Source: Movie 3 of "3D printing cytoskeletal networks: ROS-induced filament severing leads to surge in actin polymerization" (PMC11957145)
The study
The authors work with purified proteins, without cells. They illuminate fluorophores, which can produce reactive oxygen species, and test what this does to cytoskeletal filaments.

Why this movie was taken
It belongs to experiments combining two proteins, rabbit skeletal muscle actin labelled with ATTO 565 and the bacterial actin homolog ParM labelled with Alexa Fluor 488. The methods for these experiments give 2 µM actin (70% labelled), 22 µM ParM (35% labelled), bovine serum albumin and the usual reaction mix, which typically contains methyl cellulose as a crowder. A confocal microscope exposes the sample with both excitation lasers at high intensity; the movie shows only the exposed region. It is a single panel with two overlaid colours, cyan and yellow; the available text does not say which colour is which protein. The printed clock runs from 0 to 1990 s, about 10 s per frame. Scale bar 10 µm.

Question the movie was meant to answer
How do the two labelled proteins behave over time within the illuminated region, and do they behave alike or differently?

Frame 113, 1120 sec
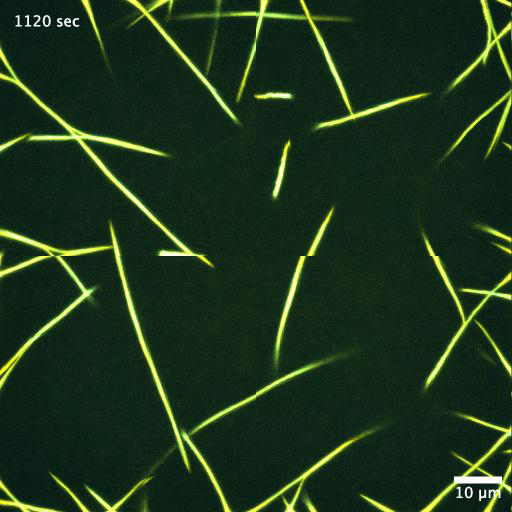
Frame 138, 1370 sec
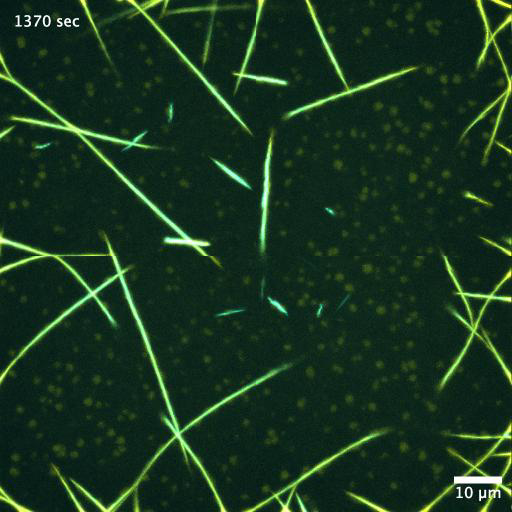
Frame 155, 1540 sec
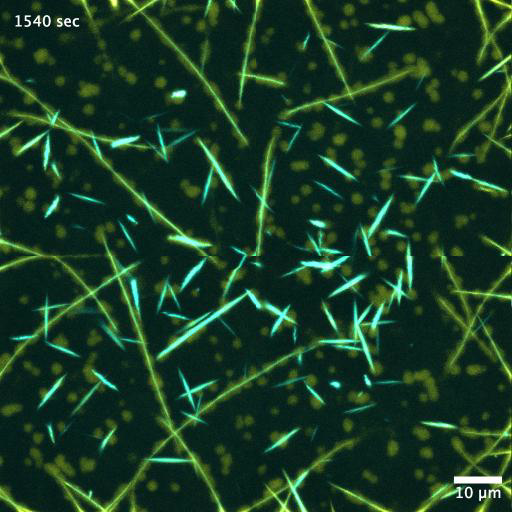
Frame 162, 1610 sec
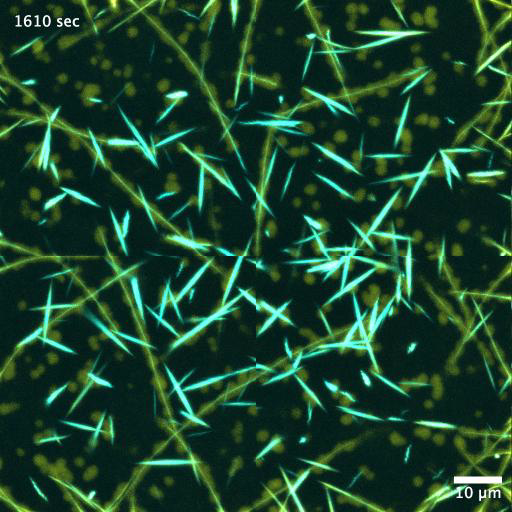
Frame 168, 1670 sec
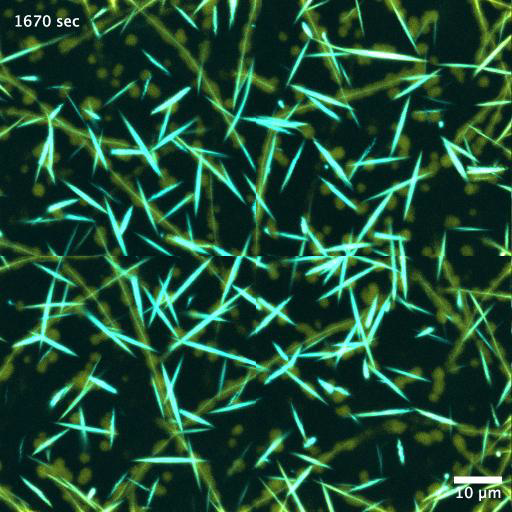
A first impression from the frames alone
Hundreds of similar-sized round foci of the second protein appear almost synchronously. Seen: none are evident at 1300 s, while more than two hundred fill the field by 1360-1370 s. They widen to about 2.4 µm and cluster, touching ones keep their outlines, and the second protein's haze falls as they form. Established: filament assembly in these conditions gives elongated bundles, not discs. Inference: the second protein may cross a threshold into a non-filamentous state, such as oxidised or crosslinked aggregates, gel-like condensates, or tiny asters too small to resolve. The late, abrupt onset suggests accumulated damage or concentration rather than slow independent aggregation.

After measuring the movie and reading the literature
Light-exposed actin signal forms sticky round blobs
In one movie, after about 22 minutes of strong light, some 300 tiny round blobs appear in the actin channel within about a minute, grow as the dissolved signal fades, tend to stay lumpy when they touch, and are followed by a similar fuzzy coat on the old filament bundles; what they are made of and why they form is untested.

Untested first. This is one movie, without z-stack, FRAP, phalloidin, scavenger or single-protein control in this buffer. What the objects are made of and why they form is inference. One comparison speaks against a simple cause: actin alone under prolonged light loses its bundles and ends blank, without discs. That sample had another dye and is not described as containing ParM or BSA, so a partner ingredient may be needed.

What is seen. ParM (cyan) bundles form first, then actin (yellow) takes over the bundles. From about 1300 s small round yellow foci appear in open solution. Counts sit at 22-47, the noise floor, through frame 130 and reach 308 at 1350 s and 338 at 1370 s. The number then stops rising while foci grow from 0.92 to 1.85 µm FWHM with a 20-26% spread. Signal per focus rises about 4.6-fold from 1360 to 1540 s, haze roughly halves, and total yellow stays flat to 1490 s. This fits one nucleation burst followed by growth from the haze.

Is it real? Width and brightness rise together, which defocus does not give. Foci are no richer in cyan than control positions: 10 of 98 above threshold against 22 of 162.

Solid or liquid? Large blobs are mostly elongated, 40 of 48 at frame 145 and 24 of 27 at frame 153, but 11 of 17 at frame 157, so slow rounding remains possible. A direct pair test had no usable pairs.

The coat. A feature the first reader did not list: a two-sided yellow skirt is on 0 of 75 bundle segments at 1300 s, 61 of 139 at 1540 s and 86 of 115 at 1640 s, while the cyan core stays mostly narrow in the three bundles followed. It looks like the foci, but shared material is inferred.

Reading. Yellow is ATTO 565-actin in the authors' figures. I favour soft, non-filamentous, actin-containing particles. A light-made BSA or methyl cellulose gel, unresolved filament balls and a viscous liquid stay open. The first reader's options were reasonable; 'oxidised' and 'threshold' are not shown.

The paper. All figures of this experiment (5, S15, S16, S17) were opened and none shows discs. S17 plots a small second actin rise near 24-28 min under a caption saying actin disassembles. The nearest outside case opened is tropomyosin-4 droplets that wet actin filaments, but those fuse rapidly and are another protein.

Worth. The observation is solid in one movie and easy to test: actin plus BSA without ParM, a scavenger, phalloidin and FRAP.

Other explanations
1. BSA or methyl cellulose gel or aggregate made by light that takes up actin or dye (22%): BSA at 15 mg/ml is in the ParM mix, and the actin-only series makes no discs. Not excluded; overlaps with the best reading except for the main ingredient.
2. Balls or asters of filaments too short to resolve (15%): S20 reports short thick bundles after severing. Round shape and coats fit poorly; needs phalloidin or EM.
3. Liquid condensates (12%): nucleation and growth from haze fit; persistently elongated large blobs (40 of 48, 24 of 27) do not, but 11 of 17 late and median aspect 1.38 leave a very viscous liquid possible.
4. Defocus or drift (3%): width and brightness rise together (correlation up to 0.84), and bundle cyan cores mostly stay sharp.
5. Bleed-through, display or compression (3%): foci move as objects and have no cyan excess above control. The dark cyan ring is probably colour subsampling, so no claim of ParM exclusion.
6. ParM needed: needles arise over the same interval in partly different places. Timing only.
Percentages for 1-3 overlap with each other and with the best reading.

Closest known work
Nearest, opened: PMC11957145, the source: light severs actin, bundles appear then vanish, third phase described as disassembly. Left as new: the round foci, their growth and the coat.
PMC11612400, opened by word search: purified tropomyosin-4 forms droplets that fuse rapidly, and its condensates wet actin filaments under hyperosmotic stress. Same: round bodies plus coating of filaments. Different: another protein, liquid, no light damage.
PMC5736627, opened by word search: MICAL-oxidised actin disassembles; no match for aggregate, amorphous, globular or cluster.
PMC12127579, redox-actin review, opened by word search: the only hit concerns tau aggregation and cofilin-actin rods.
Not opened, abstracts: PMC10011836 and PMC13463319, oxidant-driven aggregation of other proteins; PMC11009352, actin in VASP droplets.
From memory, untested: 'inactivated actin' globular assemblies.

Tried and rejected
Fixed-position measurement failed because foci move; its numbers are unused. A 4 px linking limit broke all tracks from frame 136 to 152. A wider limit kept 27 of 254 over frames 146-156, so no diffusion constant or lineage is claimed. Pair-fate test: 0 usable pairs, uninformative. Late fall in count is partly the growing mask of needles and is not read as fusion. Coat counts at frames 155-165 may include some segments where foci merely lie against a bundle or a new needle overlaps. Cyan dark ring rejected as proof of exclusion. Searches 23, 24, 30-34, 36 and 38 found no direct precedent, open-access titles and abstracts only.

